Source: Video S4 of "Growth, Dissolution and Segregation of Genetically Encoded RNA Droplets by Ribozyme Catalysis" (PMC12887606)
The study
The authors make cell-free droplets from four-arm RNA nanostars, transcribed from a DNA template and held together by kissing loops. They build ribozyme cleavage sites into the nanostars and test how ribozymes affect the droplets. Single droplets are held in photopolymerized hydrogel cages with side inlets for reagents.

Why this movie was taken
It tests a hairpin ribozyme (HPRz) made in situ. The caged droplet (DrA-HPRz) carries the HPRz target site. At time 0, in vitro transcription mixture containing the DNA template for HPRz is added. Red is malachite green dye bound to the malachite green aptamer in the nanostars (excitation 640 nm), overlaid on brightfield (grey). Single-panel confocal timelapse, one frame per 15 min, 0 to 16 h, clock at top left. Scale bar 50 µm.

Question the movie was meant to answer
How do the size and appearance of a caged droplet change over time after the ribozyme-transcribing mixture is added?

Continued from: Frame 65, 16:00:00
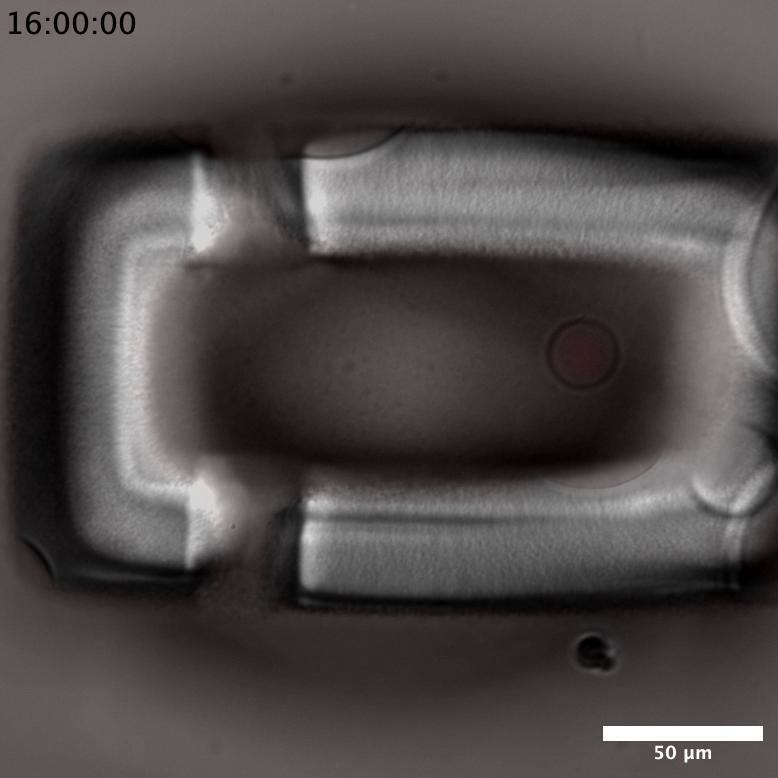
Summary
Nanostar RNAs hold the droplet together through reversible kissing loops, and the malachite green signal reports folded, dye-bound aptamer. Newly transcribed ribozyme is expected to cut the stars, lowering the number of partners each can bind.

The droplet first grew from about 57 to 63-64 µm by 01:30, staying round. Its signal dimmed only modestly, so the total rose by roughly a fifth to a quarter, which fits the authors' explanation that new droplet RNA is transcribed alongside the ribozyme. It then shrank, and from about 02:30 vacuoles opened inside, probably where weakly bound fragments separated faster than they could escape. These grew and coalesced. Between 04:15 and 04:30 a large cavity vanished, the rim collapsed on that side and the diameter dropped from about 54 to 49 µm, probably by expulsion.

Remaining vacuoles merged into one by about 07:00. The RNA shell then thinned from just under 5 µm at 09:00 to about 3.3 µm by 10:30 without visible rupture, and its vacuole may have begun to deflate. The droplet ended as a faint, round remnant about 23 µm wide at 16:00. Rounding of the droplet and its merging vacuoles through about 08:00 shows that the network stayed cohesive and fluid while it dissolved.

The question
The movie answers the question clearly for size and appearance until about 10:30, and partly afterward. After the ribozyme-transcribing mixture was added, the droplet grew (00:00-01:30), filled with vacuoles while shrinking (02:30-03:45), lost a cavity abruptly (04:15-04:30), became a single-vacuole shell (07:00-09:00), and thinned to a narrow ring (10:30-11:00). It shrank to about 5% of its peak enclosed volume by 16:00 but did not disappear. From about 11:00 the section probably left the shell's equator, so late brightness, wall thickness and vacuole fate are uncertain. The sequence fits transcription first, then ribozyme cleavage outpacing it. Companion movies support this: ready-made ribozyme causes vacuoles and a thinning shell without growth, and a caged droplet without added ribozyme stays solid. Without the same mixture carrying an inactive ribozyme, or a target-free droplet, cleavage is still not proven here.

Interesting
Growth began within 15 minutes, before much ribozyme was likely, and total aptamer signal rose with it. The droplet may carry its own DNA template, as similar droplets do (PMC13680278), so supplying transcription reagents feeds it before the ribozyme dismantles it. I am confident of the growth, fairly confident that new RNA drives it, and less sure where the template sits. Adding the mixture without the ribozyme template, without polymerase, or after DNase treatment would test this.

The abrupt loss at 04:15-04:30 suggests that a vacuole broke through its thin wall and the network resealed, so disassembly can include bursts as well as gradual dissolution. DNA nanostar droplets cut by enzymes show such popping (PMC10275875). I am fairly confident, although the expulsion fell between frames. Volumetric imaging every few seconds, with an inert tracer trapped in vacuoles, could catch it.

The shell thinned while its cavity held at about 24 µm from 07:15 to 09:00, then eased to about 22 µm by 10:30. The wall may become leakier as crosslinks are lost, letting surface tension drive deflation. I am fairly sure of the sizes until then, less of the mechanism. Permeability of the wall to sized fluorescent dextrans, with photobleaching recovery to measure RNA mobility, would test it.

